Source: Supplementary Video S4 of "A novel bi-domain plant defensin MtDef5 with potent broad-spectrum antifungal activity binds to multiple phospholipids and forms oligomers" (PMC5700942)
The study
The authors examine MtDef5, a defensin peptide from the legume Medicago truncatula made of two linked defensin domains, and test how it acts on filamentous fungi, mainly Fusarium graminearum and Neurospora crassa.

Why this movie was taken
It is part of the live-cell imaging that follows the fluorescently tagged peptide on and in fungal cells. Living N. crassa conidia and young germlings (about 4 h old) were treated with 1.5 µM DyLight550-MtDef5 (red) together with SYTOX Green (green, 0.5 µM), a nucleic-acid dye used here as a nuclear stain; it is taken up only by cells whose plasma membrane is compromised and brightens strongly on binding nucleic acid. Single panel: confocal red and green channels overlaid on the grey transmitted-light image, with plain grey side borders. One image about every 3 min for 2 h 18 min; the printed clock starts at 0. Scale bar 3 µm. The last frame is black apart from the scale bar and clock.

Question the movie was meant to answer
Where is the labelled peptide over time, how does its position relate to the green dye signal, and does the appearance of the cells change?

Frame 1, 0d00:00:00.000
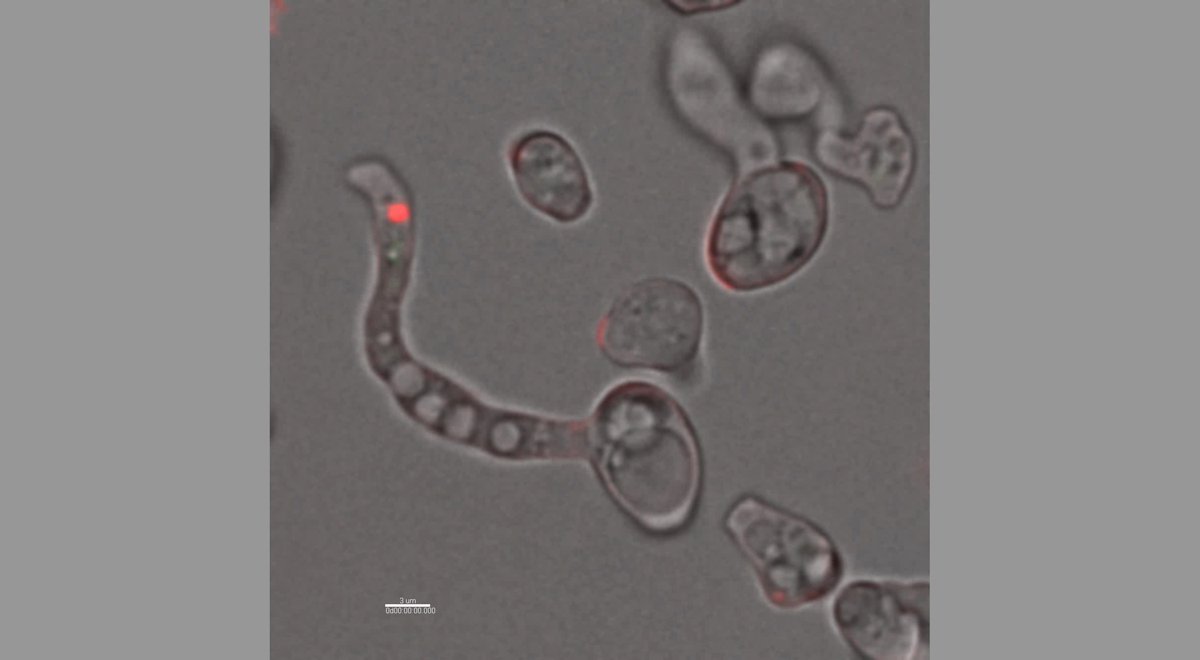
These are asexual spores (conidia) of *Neurospora crassa* and the germlings they become: walled, usually multinucleate cells that swell, then push out a germ tube by delivering secretory vesicles to its tip. Growth depends on a plasma membrane that holds turgor and ion gradients, and on vacuoles that store ions and degrade material. MtDef5 is a cationic defensin, so it should be drawn to the negatively charged wall and membrane phospholipids. The experiment asks whether it stays at that surface or enters, and whether entry coincides with membrane failure, which would let SYTOX Green reach the nucleic acids.

At clock zero the peptide has already bound, mostly at the cell periphery and unevenly: it forms arcs or caps on several conidia and leaves much of their outline weakly labelled. At this resolution wall and membrane cannot be separated. The long germling also carries one intense peptide focus behind its tip, perhaps an early entry site or endocytic compartment, though a surface aggregate is possible. SYTOX Green shows only faint specks near that focus and no clearly stained nuclei, so most membranes are probably still intact. Sharp-edged, round vacuoles in the germ tube and its parent conidium show that internal organization persists.

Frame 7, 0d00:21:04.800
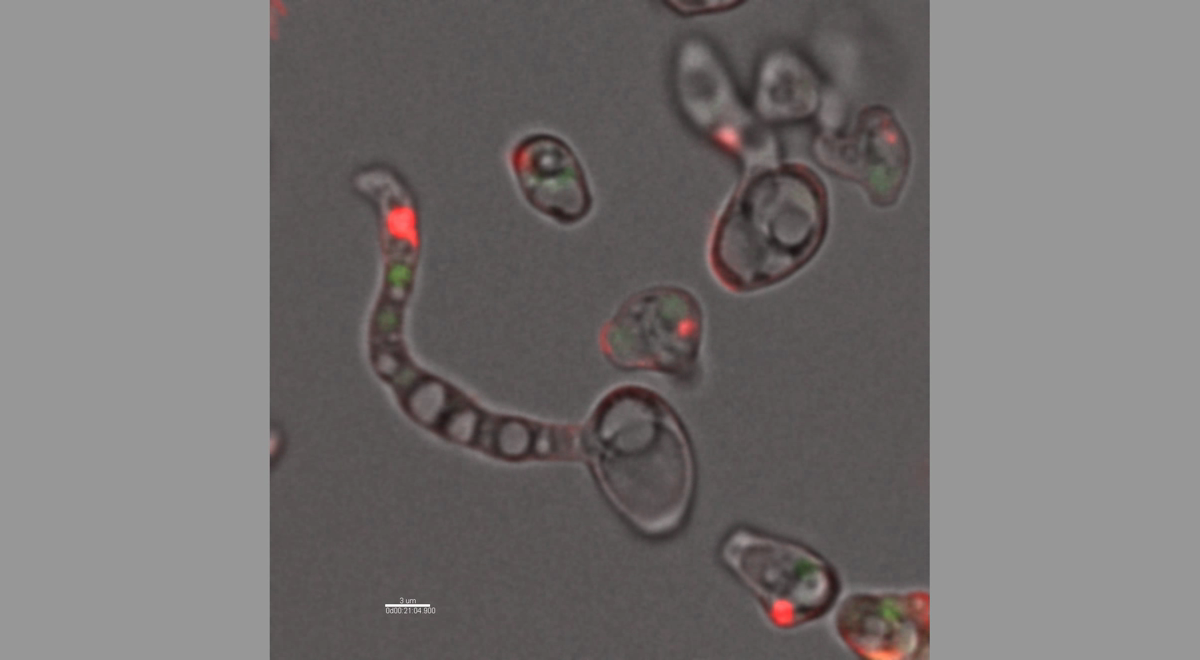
MtDef5 is now concentrating at a few discrete sites while membranes begin to leak, and leakage does not simply follow how much peptide coats the surface. The germ tube's focus enlarges, new foci build at a germling's neck and at one conidium's end, and the central conidium gains a second focus opposite its original cap. Steady growth at fixed sites suggests local accumulation or entry, though surface aggregation remains possible.

SYTOX Green now marks dim, rounded patches, probably nuclei, in the germ tube and several conidia, mostly beside the peptide rather than overlapping it. In the central conidium faint dye precedes the second focus, so early permeability may help peptide enter. The cell at the field's corner gains both labels from about 15 min, while the large, well-coated conidium still shows no obvious dye.

The long germ tube has not extended, suggesting stalled growth. Between about 6 and 15 min its two leading large vacuoles give way to a single bigger one, most simply by fusion; vacuoles in other cells also become larger or more distinct, perhaps as ion balance fails, though focus may contribute there.

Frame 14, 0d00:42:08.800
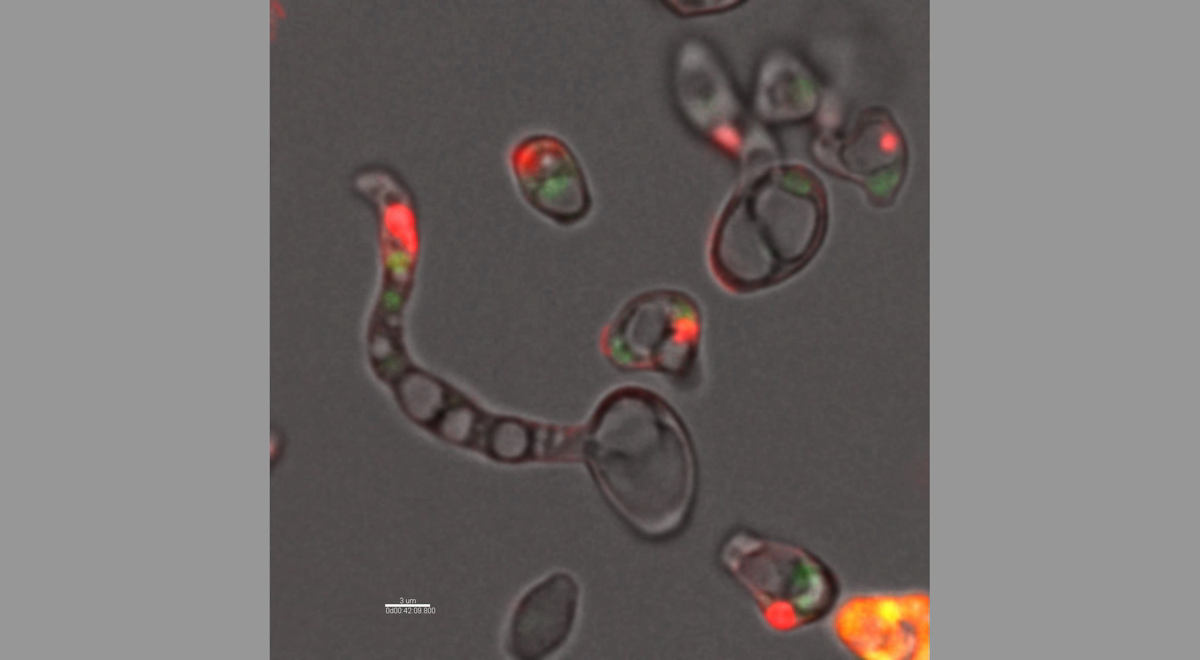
The cells are now failing at two speeds. The corner cell, which held only dim, partial label at 21 min, loses its barrier abruptly: by the next image, 6 min later, SYTOX Green and MtDef5 fill it, so the plasma membrane has probably given way wholesale. SYTOX then fades while peptide stays intense, perhaps because MtDef5 competes for nucleic acids (it binds DNA in vitro, PMC5964164), nucleic acids leak or degrade, or the dye bleaches.

Elsewhere the leak stays slow and local. The large coated conidium, previously dye-free, shows a SYTOX patch near its neck from about 27 min. The germ tube's peptide spreads backward into the nearest SYTOX patch, the first overlap there, favouring entry over a surface clump.

Vacuoles consolidate well beyond the strongly labelled cells. In the central conidium many small ones give way to a few large ones, squeezing dye-stained cytoplasm toward its ends; the large conidium goes from several to two by 27 min, and the parent spore's small cluster becomes one compartment. Fusion and swelling are likely. As the germ tube's rear vacuoles swell, its dye-stained bodies slide about 1 µm toward the tip. A conidium that drifted in has no clear peptide and only a trace of flickering dye, so susceptibility varies.

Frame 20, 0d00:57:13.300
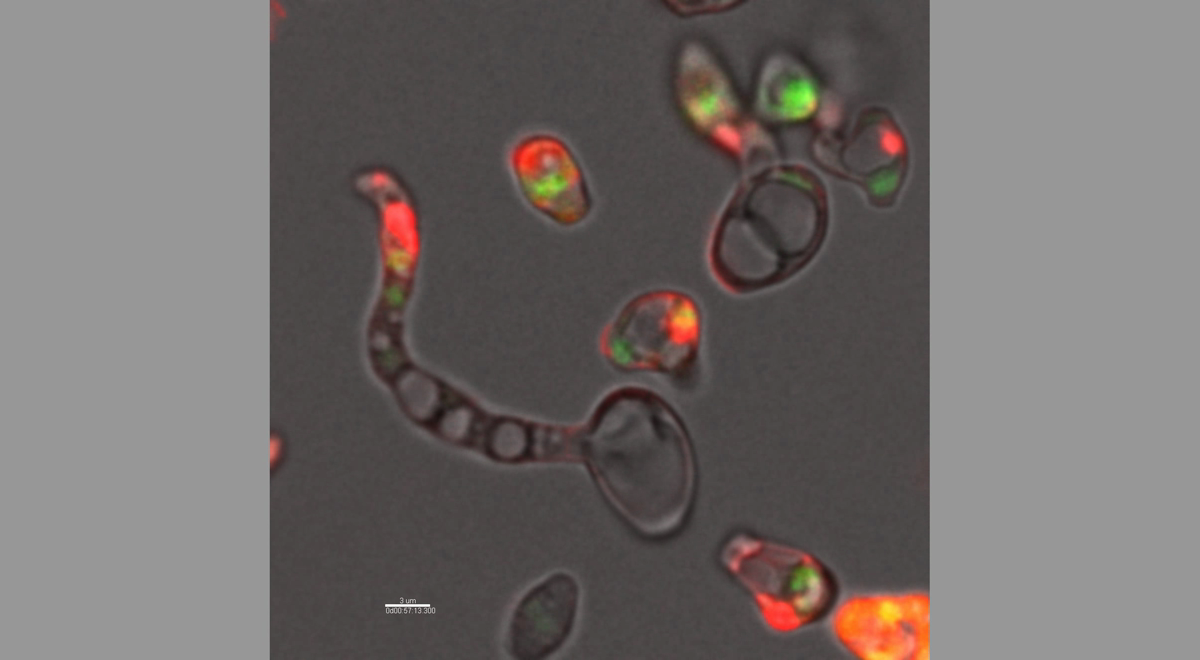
The abrupt failure seen in the corner cell now overtakes cells that had been leaking slowly, so the two speeds look more like successive stages. The capped conidium holds a local SYTOX patch at 48 min; by the next image, at 54 min, both labels have spread through its previously unstained end, as expected when a local lesion gives way to general membrane failure. Between 54 and 57 min the germling with peptide at its neck does the same. Its neighbour brightens strongly with SYTOX but gains little visible peptide, so dye entry does not require bulk peptide accumulation.

Elsewhere invasion stays gradual: peptide overlaps SYTOX at one end of the central conidium, lines more of the lower germling and reaches the long germ tube's tip. That tube's vacuolated rear and parent spore stay largely unlabelled; packed vacuoles probably slow spread. The large conidium's peptide remains peripheral. The drifted conidium's trace of SYTOX wavers near the limit of detection and stays far below the failed cells, so it is not clear evidence of leakage.

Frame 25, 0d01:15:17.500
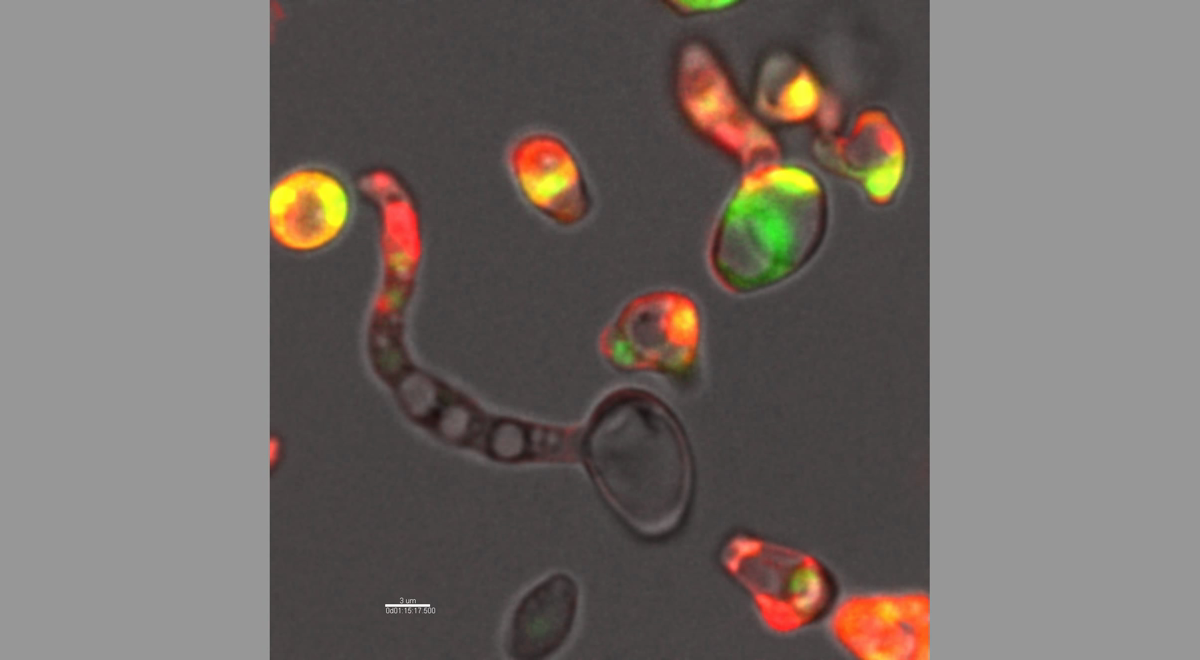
Membrane failure now reaches the large conidium and starts at one end. Its small SYTOX patch at the neck becomes a bright band by about 63 min, joined there by MtDef5. SYTOX then spreads toward the far end over roughly 12 min, while peptide stays near the neck and far rim. The lesion faces the germling that failed just before; if they share cytoplasm, damage may have passed through the neck. The vacuole nearest the neck loses its clear outline as dye spreads across it, whereas the far one keeps a sharp boundary, so internal membranes may also be failing from the neck end; stained cytoplasm lying above could look similar.

Dye probably leads because SYTOX is small, whereas the peptide is larger and binds as it goes. The germling's neighbour, earlier stained mostly by SYTOX, now accumulates overlapping MtDef5, so its missing peptide was a delay. The vacuolated cell beside it follows by 69 min, when a cell at the field's edge also starts to take up dye, and the long germ tube's peptide advances to its next SYTOX patch.

A round cell drifts in already filled with both labels. The drifted conidium's faint SYTOX peaks briefly at 69 min and falls again, which does not look like progressive leakage.

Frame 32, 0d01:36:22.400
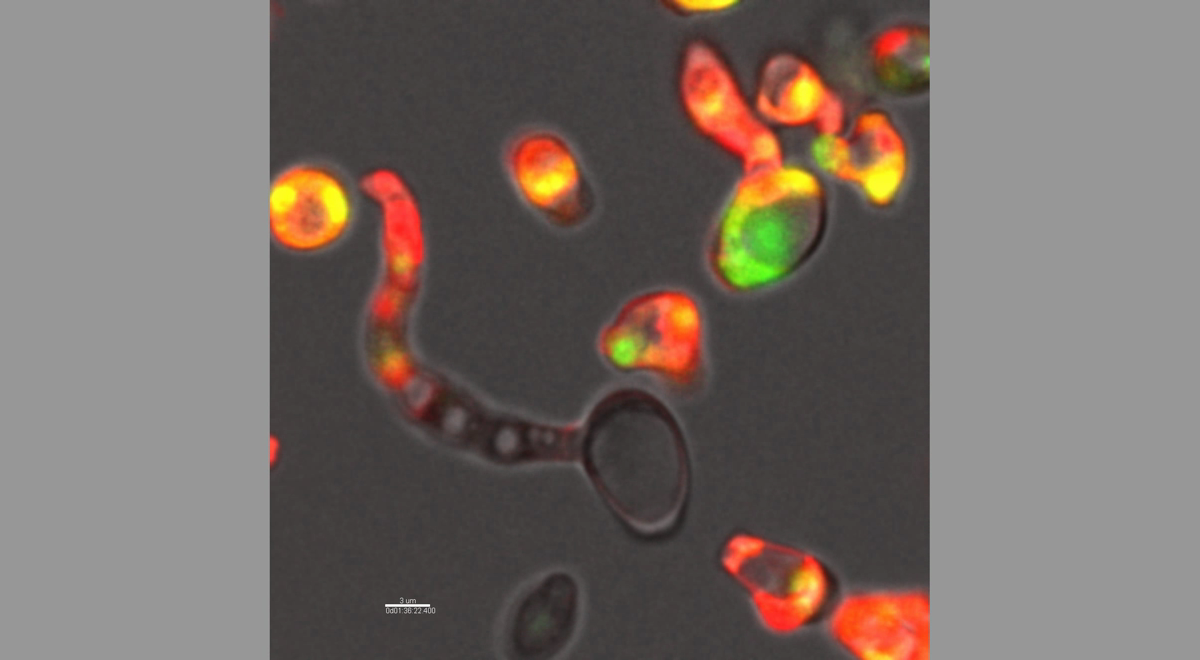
MtDef5 is catching up with the dye in cells that had already leaked, so SYTOX entry again precedes bulk peptide loading. The cell cut by the field's upper edge changes from mainly SYTOX to strong overlap. In the central conidium, peptide spreads around and over the vacuole; one round SYTOX-stained body, probably a nucleus, brightens and its peptide signal roughly triples, though it stays near half that of the heavily loaded cytoplasm.

The long germ tube is invaded in steps: at 90 min peptide and brighter dye appear together at its next SYTOX patch, at the bend, with weaker label between foci. Peptide then edges around the first large vacuole. The rear and parent spore remain mostly unlabelled, but they are changing: the rear vacuoles shrink, allowing for some defocus, and the parent spore's last internal partition disappears, leaving one large vacuole by about 90 min.

The large conidium changes late. SYTOX builds at its far end; then, between 90 and 96 min, its far vacuole collapses to a small remnant as dye and peptide flood that flank and the neck to its germling fills. This coincidence suggests that vacuole shrank or ruptured as surrounding cytoplasm was flooded, and supports cytoplasmic continuity. A capped cell arrives from outside the field by about 78 min, rich in surface peptide but nearly dye-free.

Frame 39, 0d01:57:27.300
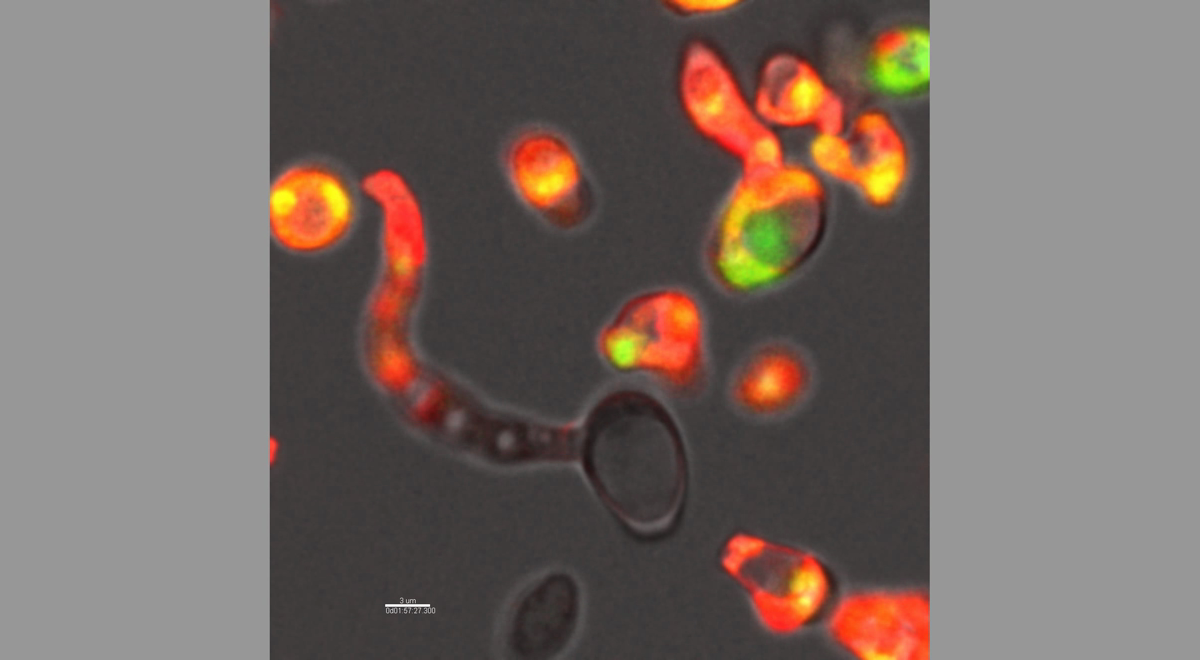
The capped cell that arrived late now loses its barrier. It holds only dim SYTOX until about 96 min, then brightens sharply in a single 3-min step and fills further by 105 min. Its surface cap was already intense, yet the dye filled the interior first; MtDef5 overlaps the dye beyond the cap only over the following 6 to 20 min. Dye again leads peptide, so bulk peptide loading is not needed for this failure.

Elsewhere MtDef5 keeps moving into dye-stained regions. It catches up with SYTOX in a neighbouring cell's small lobe and spreads down the large conidium's flank, starting to overlap dye at the far end. In the central conidium it keeps building in the probable nucleus, to about three quarters of the level in the loaded cytoplasm. The large conidium's rounded central compartment remains SYTOX-rich but peptide-poor, perhaps because a remaining vacuolar membrane excludes peptide or because the interior offers few binding sites.

In the long germ tube, a peptide focus lacking obvious SYTOX strengthens beyond the first large vacuole, but the rear and parent spore remain mostly unlabelled. The drifted conidium's trace of dye sinks toward background, while its granular interior keeps rearranging between images, which hints that it is alive. A cell already loaded with peptide settles into view by 117 min, too late to show how it failed.

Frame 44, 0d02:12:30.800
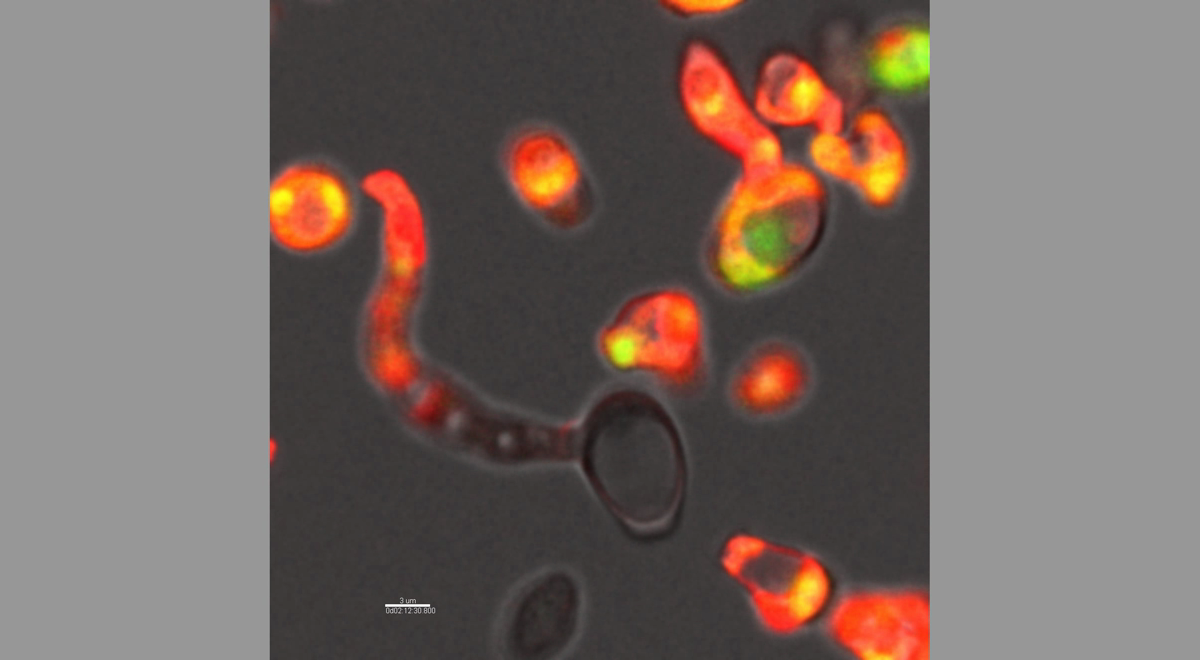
The system is approaching an end state: most cells have already lost their barrier, and what remains is slow redistribution of MtDef5 inside them. In the large conidium, peptide keeps working into the dye-rich cytoplasm at the far end, so overlap increases there. A faint peptide haze also appears beside the SYTOX-rich core, which dims by about a fifth. This could be peptide seeping into the central compartment, or labelled cytoplasm lying above or below it. In the central conidium, the probable nucleus stays SYTOX-bright and its peptide climbs to most of the level in the loaded cytoplasm, so it is reached late rather than excluded.

The last cell to fail, at the field's edge, gains peptide across more of its dye-stained interior. Its dark gaps and distinct cap persist until the final view, when the whole cell blurs; that apparent evening-out is probably defocus rather than a new failure of internal membranes.

The long germ tube neither grows nor is invaded farther back. Its rear vacuoles look smaller still, down to about 1 µm for the one nearest the spore, although defocus may exaggerate this. That rear, its parent spore and the drifted conidium remain largely unlabelled, so for these cells absence of dye does not establish survival.

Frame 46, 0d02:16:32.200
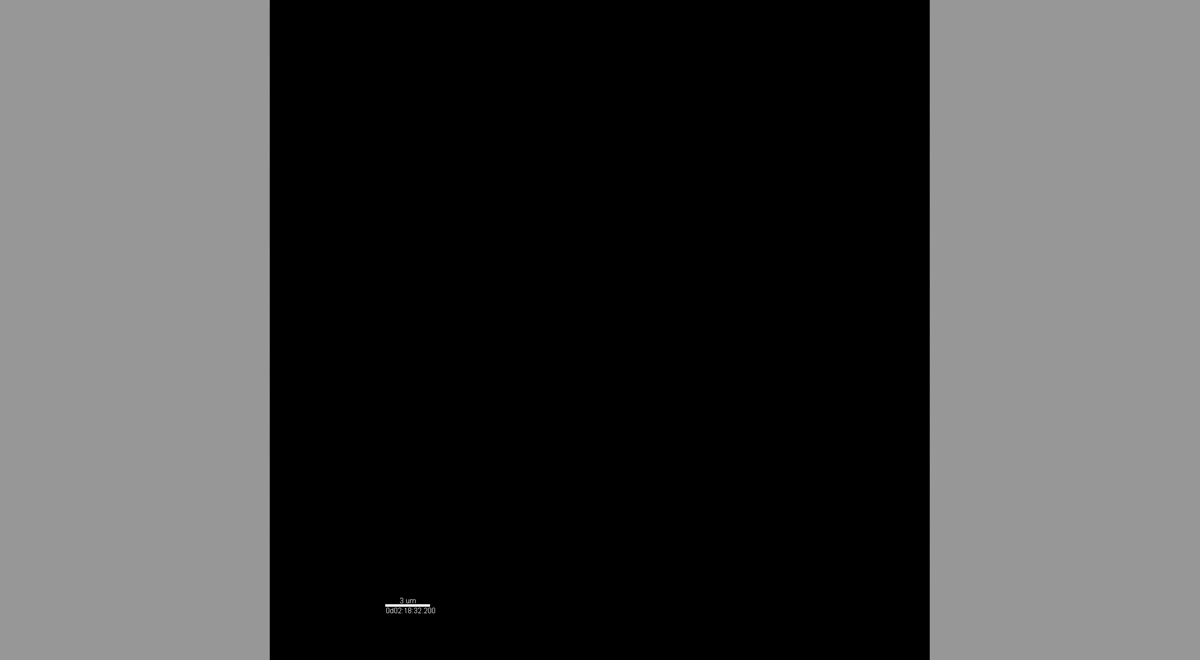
The cells cannot be followed any further. At the last printed time, about 2 h 18 min, the field is black. Because the transmitted-light image vanishes together with MtDef5 and SYTOX Green, this is missing image data, not lysis, dye loss or bleaching.

The last usable view, at 2 h 12 min, is therefore the end point. Most conidia and germlings have lost their barrier, usually showing SYTOX Green before bulk MtDef5 fills the cytoplasm. This order fits a peptide that first binds the surface, opens local lesions and then loads through them, although small early amounts of internal peptide could go undetected. Once inside, MtDef5 remains uneven: it is sparse in the large conidium's SYTOX-rich core, but it has reached the central conidium's probable nucleus, where it overlaps bright dye. The long germling's rear and parent spore, and the drifted conidium, remain largely unlabelled, so their fate is unresolved. Without untreated cells here, the movie alone cannot exclude some contribution from imaging stress.

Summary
MtDef5, a cationic peptide, binds the conidial surface, concentrates at a few sites and appears to breach the plasma membrane there. SYTOX Green reports the breach by reaching nucleic acids. At 0 min, peptide forms arcs and caps on several conidia and one focus in the long germ tube, with almost no dye. By 21 min, the foci grow and dim SYTOX patches appear. The corner cell, already dimly labelled, fills abruptly between 21 and 27 min, a capped conidium between 48 and 54 min, and the large conidium fills with dye from about 63 to 75 min. A capped cell that arrives at about 78 min brightens between 96 and 99 min. Meanwhile, small vacuoles give way to fewer, larger ones in several cells. From 75 to 117 min, peptide spreads through most leaky cells and advances stepwise along the germ tube, which never visibly extends. Its rear, its parent spore and one drifted conidium remain largely unlabelled at the last usable view, about 2 h 12 min. Distinct images come only every 3 to 6 min, which limits the timing of each failure.

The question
The movie answers this partly. MtDef5 starts at the surface and in local foci (0 min), intensifies there while separate SYTOX patches appear (42 min), then fills much of most leaky cells (75 and 117 min). Dye often precedes bulk peptide, most clearly in the large conidium at 75 min. Round SYTOX-stained bodies, probably nuclei, gain peptide later: in the central conidium from faint at 75 min to most of the cytoplasmic level by 132 min. Peptide therefore overlaps these bodies, but the movie does not show it concentrating there above nearby cytoplasm, and in the germ tube its foci peak slightly behind the dye patches. The dye-first order is not universal: the germ tube's focus precedes clear dye nearby, and its tip stays peptide-rich but dye-poor. Appearance does change: vacuoles reorganize and labelled interiors lose definition. Single optical planes cannot separate wall, membrane and nearby cytoplasm, and untreated cells are not shown, so the entry route and cause remain unproven. The two steps can be separate: the related MtDef4 is reported to enter N. crassa without SYTOX uptake (PMC3853197).

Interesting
SYTOX loses ground as peptide accumulates, notably in the corner cell (27 to 117 min). MtDef5 may displace dye from nucleic acids, since it binds DNA in vitro (PMC5964164), or nearby DyLight550 may quench it by energy transfer. Dye also dims in the peptide-poor core of the large conidium, so bleaching or degradation probably contributes. The shift is clear, the cause uncertain. Test with unlabelled peptide, in vitro competition and acceptor bleaching.

Vacuoles consolidate before or without strong labelling: two merge in the germ tube by 15 min, the large conidium has two by 27 min, and the unlabelled parent spore holds one by about 90 min. The large conidium's far vacuole then collapses between 90 and 96 min as that flank floods, and the germ tube's rear vacuoles shrink after about 60 min. An ionic or osmotic response is plausible, but carbon starvation alone causes heavy vacuolation in Neurospora and agitation can fuse the vacuoles (PMC10732065). I am moderately confident, because focus varies. Test with tagged vacuolar membranes, z-stacks and untreated controls.

Peptide advances slowly past the germ tube's bend, sparing its rear and parent spore. Packed vacuoles, peptide binding or an unseen septal plug could protect them. Spores are not always spared: in the companion movie of FM4-64-stained germlings, peptide spreads from the spore end toward the tip, so the entry site probably sets the direction. The pattern is clear, the mechanism a guess. Test with septum and Woronin-body markers, mutants lacking plugs, and regrowth after washout.

